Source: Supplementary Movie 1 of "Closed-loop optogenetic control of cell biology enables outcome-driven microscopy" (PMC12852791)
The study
The authors couple live image segmentation to patterned light, so that software updates the illumination of optogenetic cells during imaging, aiming at a user-defined outcome.

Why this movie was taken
It is a first test on cell migration. One HT1080 cell stably expresses a construct in which blue light recruits the RAC1 activator TIAM1 to the plasma membrane (TIAM-tagRFP-SSPB with mVenus-iLID-CAAX), plated on fibronectin with thymidine to block division. Left: the cell in grey (epifluorescence; the channel shown is not stated), its segmentation outline (purple), the predefined circular path, the 470 nm LED-illuminated region (blue), and centroid positions as dots coloured by time; grey lines mark the centroid's angle relative to its start. The controller lights the cell region closest to the next setpoint on the path. Right: relative angle (0-360°) against time (min). Irradiance is constant, 0.23 µW/cm². Images were acquired every 60 s; clock in h:min, last frame 12:16 h. Scale bar 10 µm. The opening frame is blank.

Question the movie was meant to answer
How do the cell's position, shape and speed change over time relative to the illuminated region and the desired path?

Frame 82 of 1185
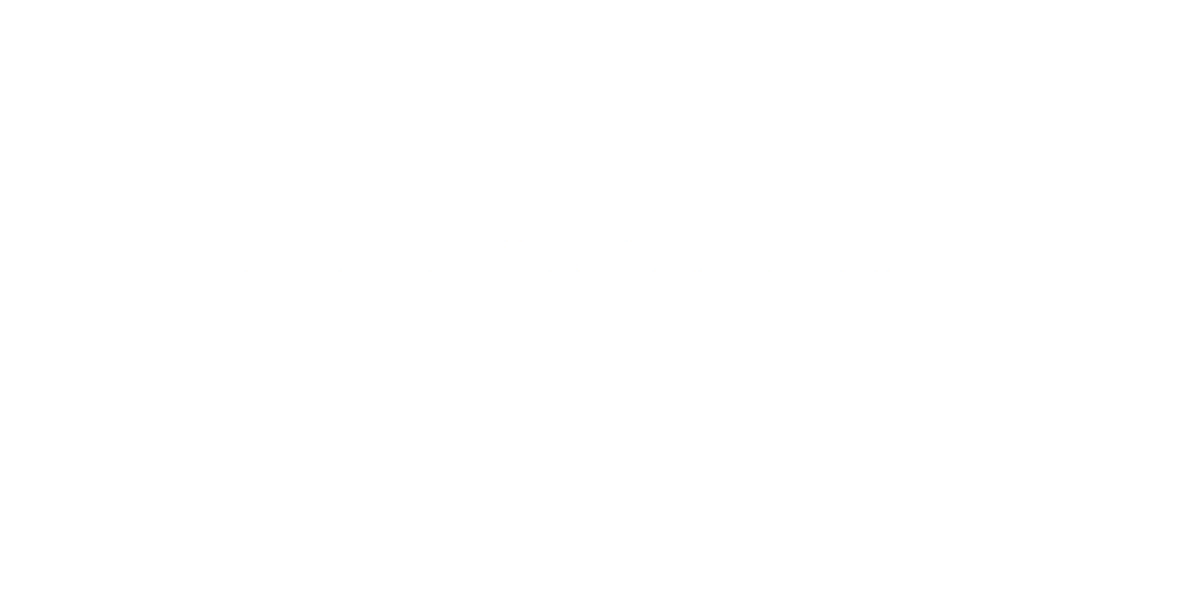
The system is a single HT1080 fibrosarcoma cell, a motile mesenchymal type, gripping fibronectin through integrins and carrying a light-controlled switch for RAC1. In the dark, TIAM-tagRFP-SSPB should be mostly cytosolic. Blue light opens the iLID domain, which the CAAX lipid anchor holds at the plasma membrane, so that it binds SSPB and brings TIAM1 to the lit membrane. From other work, TIAM1 loads RAC1 with GTP, and RAC1 acts through the WAVE complex and Arp2/3 to build branched actin that pushes out a lamellipodium. Net movement also needs new adhesions at the front, and actomyosin contraction and adhesion release at the rear. iLID reverts within about a minute in darkness, so the activated zone can follow the light. Thymidine keeps division from interrupting the run.

The experiment asks whether a front imposed by light, and moved as the cell moves, can override the cell's own polarity and steer it around a circle, and how faithfully shape and speed follow.

This frame is still blank: no cell, outline, path or angle trace is visible. The cell's starting shape, polarity and any response to light therefore remain unknown, and the blankness says nothing about its physiology.

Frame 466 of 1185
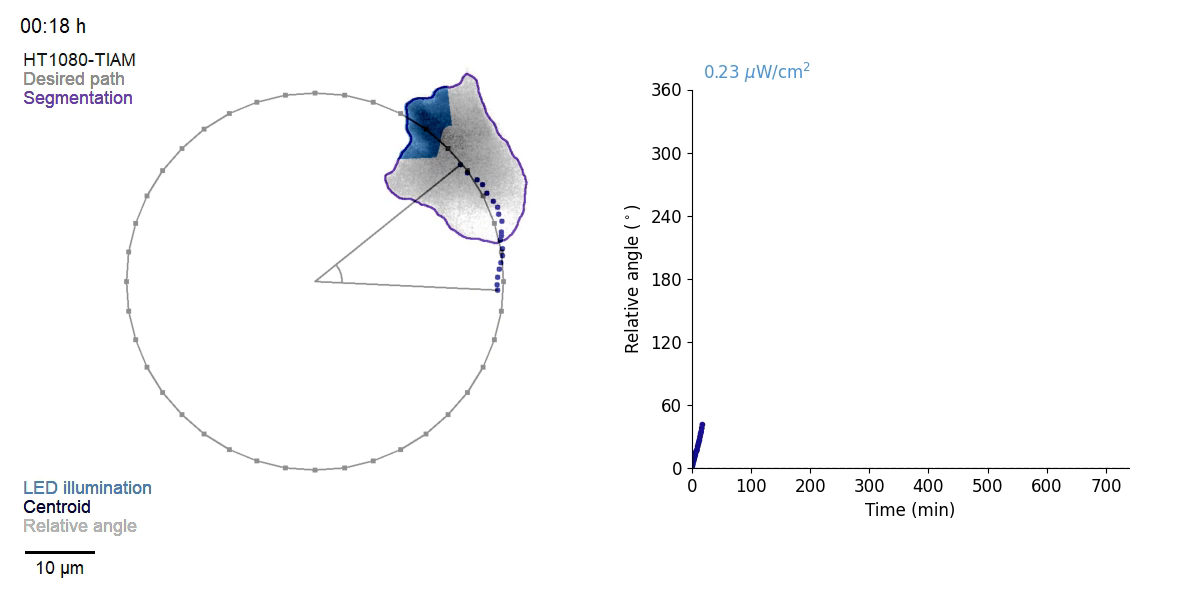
The cell has turned a light-imposed RAC1 zone into a working front and is crawling with its whole body. At 0:00, with the light already on, it is broadly spread with a ragged edge and no clear tail. By 0:02 the lit edge bulges forward and the opposite margin has smoothed. Protrusion first outruns retraction: by 0:06 the front has advanced about 7.5 µm but the rear only about 4 µm, and the spread area has grown from roughly 275 to 320 µm². The rear then speeds up and tapers, so by 0:18 the cell has left nearly all of its original footprint. Its rear has therefore released and retracted, probably by actomyosin contraction, and the cell has not merely stretched. The front is now wide and angular, with an unlit point on the outer side beside the lit zone, so protrusion is not confined to the light.

The centroid has advanced about 42°, or roughly 20 µm in 18 min (about 1.1 µm/min), staying within about 1.2 µm of the path. It goes fastest after 0:10, once the rear is keeping up. The cell turns as the light moves, which favours steering by light, but without a dark period and over so short an arc, pre-existing polarity may have helped.

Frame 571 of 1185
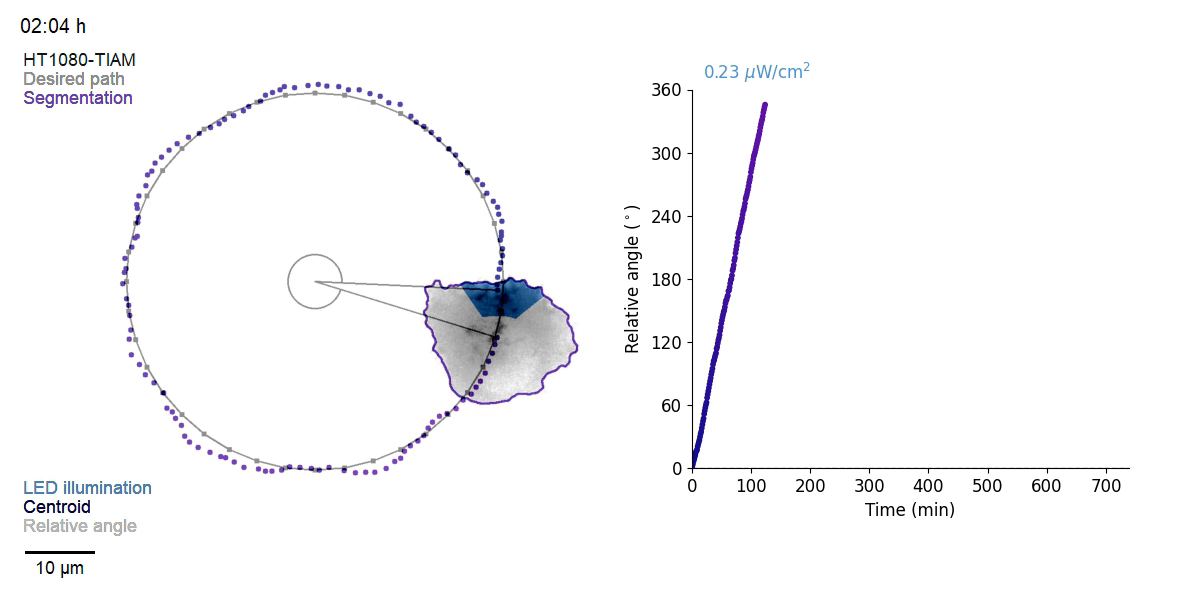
The cell has kept re-forming its front around the moving light and is about 14° short of a full lap. Its front-rear axis has rotated with the path through most compass directions, so the pre-existing polarity I allowed for earlier cannot explain the turning. Spontaneous curving is also unlikely to match this centre and radius.

Between 0:18 and 2:04 the centroid covers about 304°, near 1.35 µm/min, and the angle trace is almost straight. Protrusion, adhesion and rear release therefore keep pace with one another, with no sign yet of fatigue or desensitisation to light.

The centroid strays mostly outward, by up to about 2 µm, then returns. The cell probably overshoots along its current heading until RAC1-driven protrusion builds at the new lit edge.

Shape varies more than speed: the lit front is often lobed or notched, and the cell alternates between a tapered body and a broad fan. This suggests local protrusion bursts within a stable overall polarity.

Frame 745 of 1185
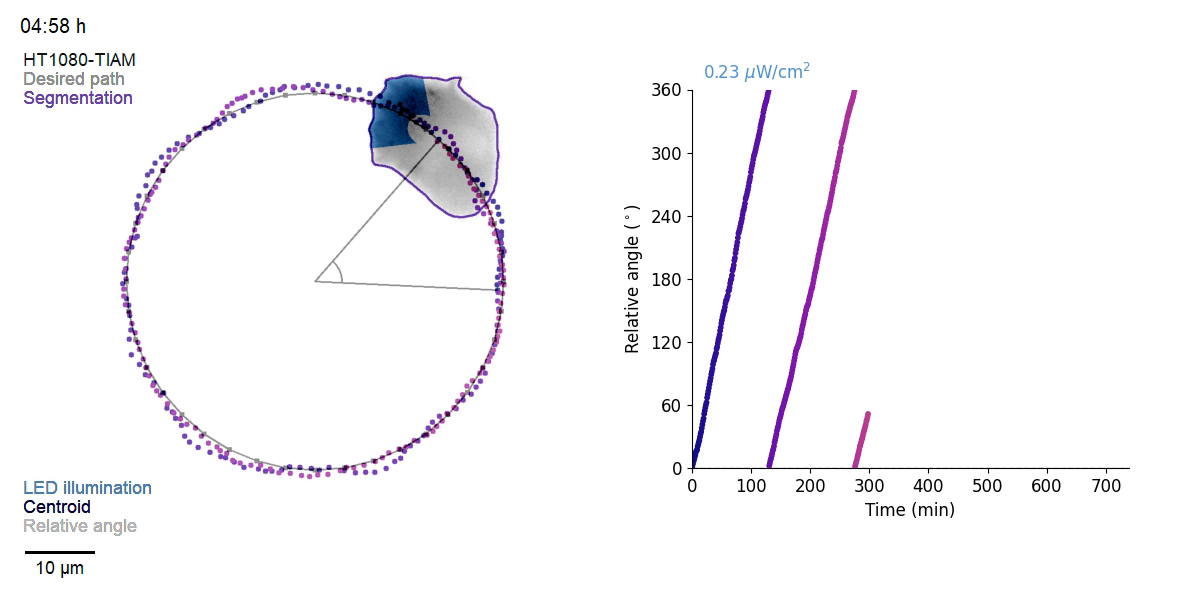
The cell has finished a second lap and started a third, so one RAC1-driven front can be renewed around the compass for nearly five hours. Lap two took about 145 min against 130 for lap one, so mean speed fell from roughly 1.3 to 1.2 µm/min. It is slow, near 1.1 µm/min, until about 03:20, picks up to nearly 1.3 by 04:00, then slows again as the lap closes. That recovery argues against steady loss of light sensitivity. In both laps the far side of the circle from the start contains the quickest stretch, so something fixed in place may add to fluctuating adhesion turnover or rear release.

The most striking event comes just after lap two begins. At 02:16 a large unlit arm reaches outward, and by 02:20 to 02:24 the front is split into a lit lobe between unlit ones, while the centroid strays inward by about 1.3 µm. By 02:32 the extra lobes have merged back into one rounded cell. The cell then swings outward by about 1.5 µm, so its errors now go both ways, which qualifies my earlier "mostly outward". These sideways excursions fall in different places from lap one, suggesting variable protrusion more than fixed flaws in the fibronectin. Retracing its own footprint causes no obvious deflection.

After this the outline is mostly smoother than in lap one, though it still ranges from compact to broad to the present tapered rear. A small unlit outer corner again sits beside the lit front, so light biases protrusion without monopolising it.

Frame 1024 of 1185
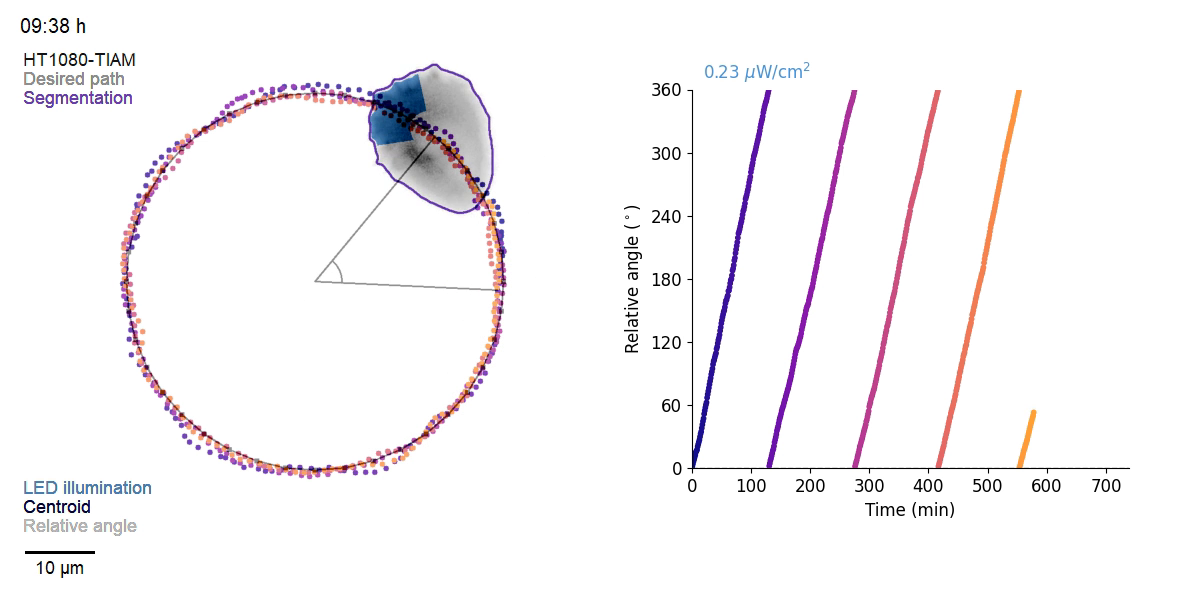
The cell keeps converting the moving TIAM1 recruitment zone into a usable front: it has completed laps three and four and is about 53° into a fifth, some 700 µm of crawling. Those laps took about 141 and 138 min, against 145 for lap two, so mean speed is holding near 1.2 µm/min. The steering system as a whole therefore shows no progressive fatigue or light desensitisation. Within each lap the pace still varies by place: near 1.1 µm/min around the starting side and up to nearly 1.4 on the far side, as in the first two laps. A repeat so regular points to something fixed in space, perhaps the fibronectin, the cell's own deposits or uneven light, more than to random adhesion turnover.

The cell hugs the path most closely in lap three, with a typical error near 0.4 µm, but lap four loosens again to about 0.7 µm, running inside the path by up to 1.5 µm around 07:00. The bias has thus moved from outward in lap one to slightly inward, so the early overshoot has gone but accuracy has not steadily improved.

The cell varies between an oval, a broad fan and a tapered body, with a smoother outline than in lap one and area steady near 280 µm². It does not divide, as thymidine intends. A dense patch near the cell centre is often clear in lap four; a central patch was also visible at 0:00. It may be juxtanuclear Golgi or endosomes carrying the membrane-anchored probe, but cell thickness could also contribute in epifluorescence.

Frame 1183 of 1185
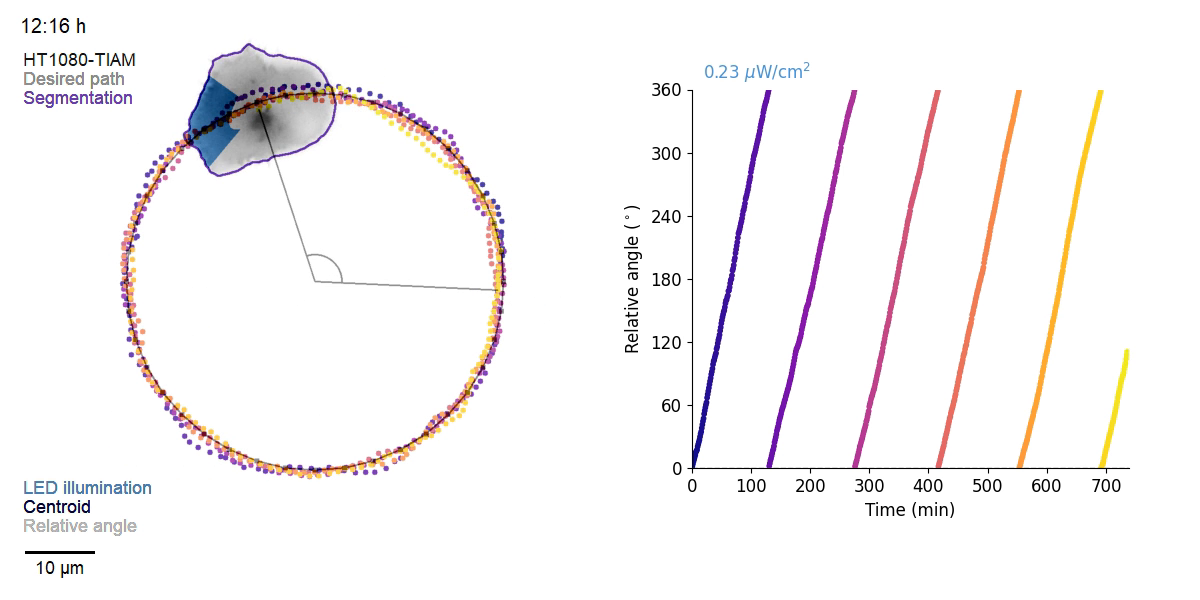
The cell ends the run still steerable, completing lap five and reaching about 111° into lap six. That is some 900 µm of crawling in 12 h at a mean near 1.2 µm/min. Lap five took about 138 min, but its pace was uneven: about 1.4 µm/min between 10:04 and 10:56, nearer 1.1 until 11:50, then about 1.3. The light-to-RAC1 pathway therefore still works. The quick and slow stretches fall on the same sides of the circle as in earlier laps, so place probably contributes as well as the balance of protrusion, adhesion and rear release.

The front is also less tidy. From about 11:14 it repeatedly carries notches and spikes, some outside the lit zone. At 11:50 it splits, with the light spanning a cleft and a large, mostly unlit lobe reaching inside the circle. The slowing had begun nearly an hour before this split, so the split cannot have started it. The split does accompany a sideways error: the centroid shifts inward by about 2.2 µm near 11:54, the largest of the run, partly because the lobe itself carries area inward. The cleft fills by about 11:56 and the cell is back on the path by about 12:06. At 12:16 it has a broad lit front and lies slightly inside the path. Probably the lobes competed for actin and membrane, and renewed TIAM1 recruitment settled the contest.

With one cell and no dark or constant-light control, the movie shows durable steering but cannot say how much of the speed comes from light.

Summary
Blue light recruits TIAM1 to one patch of the HT1080 cell's membrane. From other work, TIAM1 then activates RAC1, which drives branched actin and a lamellipodium there. The software keeps moving the lit patch along the circle, and iLID's dark reversion should let the old front fade. Neither RAC1 nor actin is imaged.

At 0:00 the cell is spread and ragged without a clear tail. Its lit front advances first, so the spread area grows by nearly a fifth by 0:06, and then the rear retracts. By 0:18 it has a broad front and a tapered rear and has left nearly all of its original footprint, so the whole body moves. It completes laps at about 130, 275, 416, 554 and 692 min, and ends at 12:16 about 111° into lap six. That is roughly 900 µm at a mean of 1.2 µm/min. Lap two was slowest (145 min), lap one fastest (130 min), and the others took 138-141 min, so steering lasts without progressive fatigue. The front splits into competing lobes at 02:16-02:28 and at 11:50, and each time the cell strays inward and then recovers.

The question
The movie answers the question partly. Position is clear: the centroid follows the lit region around the path for over five laps, almost always within 2 µm. It lies mostly outside the path in lap one (up to about 2 µm near 01:24) and on average slightly inside from lap three on, with the largest inward error, about 2.2 µm, near 11:54. Tracking is tightest in lap three and does not improve steadily. Speed averages much the same from lap to lap, but within laps it ranges from about 1.1 µm/min around the starting side to nearly 1.4 on the far side. Shape is polarised toward the light but changes continually: angular with an unlit point at 0:18, lobed through lap one and the start of lap two, smoother through laps three and four, notched and then split late in the run. The axis turning through all compass directions strongly supports light steering; in endothelial cells, too, moving the lit region led a cell carrying light-recruited TIAM1 to follow (PMC10393062). Because the light is updated from the cell's own position, and there is no dark control or second cell, how much speed or shape change light causes remains open. In the authors' movie with stepped irradiance, a different cell averages about 36, 30 and 39 µm/h at 1.49, 0.79 and 1.79 µW/cm², which hints at only a modest effect of light dose.

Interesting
1. Unlit lobes can compete with the lit front (02:16 arm; 11:50 cleft), each time with inward straying. At 11:50 the cell had already been slow for nearly an hour, so the split did not start the slowing. Lobes may share limited actin, membrane or tension, but the mechanism is a guess. A RAC1 activity biosensor with F-actin imaging, and deliberate lighting of two fronts, would test it.

2. The cell's speed depends on where it is. On all five laps the part opposite the start is among the quickest and the arcs either side of the start are slow, a difference of roughly 20%. I am fairly sure of the pattern but not its cause: uneven fibronectin, uneven light across the field, or the cell's deposits. Moving or rotating the path, reversing its direction, and mapping light and fibronectin would separate these.

3. No later lap, on retraced ground, beats lap one. In MDCK epithelial cells, footprints rich in deposited fibronectin and laminin raise speed (PMC8257581), so here the fibronectin coat may already be enough, or ageing may offset a benefit; the evidence is weak, from one cell. Comparison with a path that always crosses fresh substrate would test it.

4. A dense patch near the cell centre is present at 0:00, faint at 0:18, and often clear from lap four to the end. It could be Golgi or endosomes carrying membrane-anchored probe, or a thicker cell body, and it comes and goes, so steady accumulation is not shown. Golgi, endosome and nuclear markers with confocal imaging would identify it and show whether it reorients with the front.

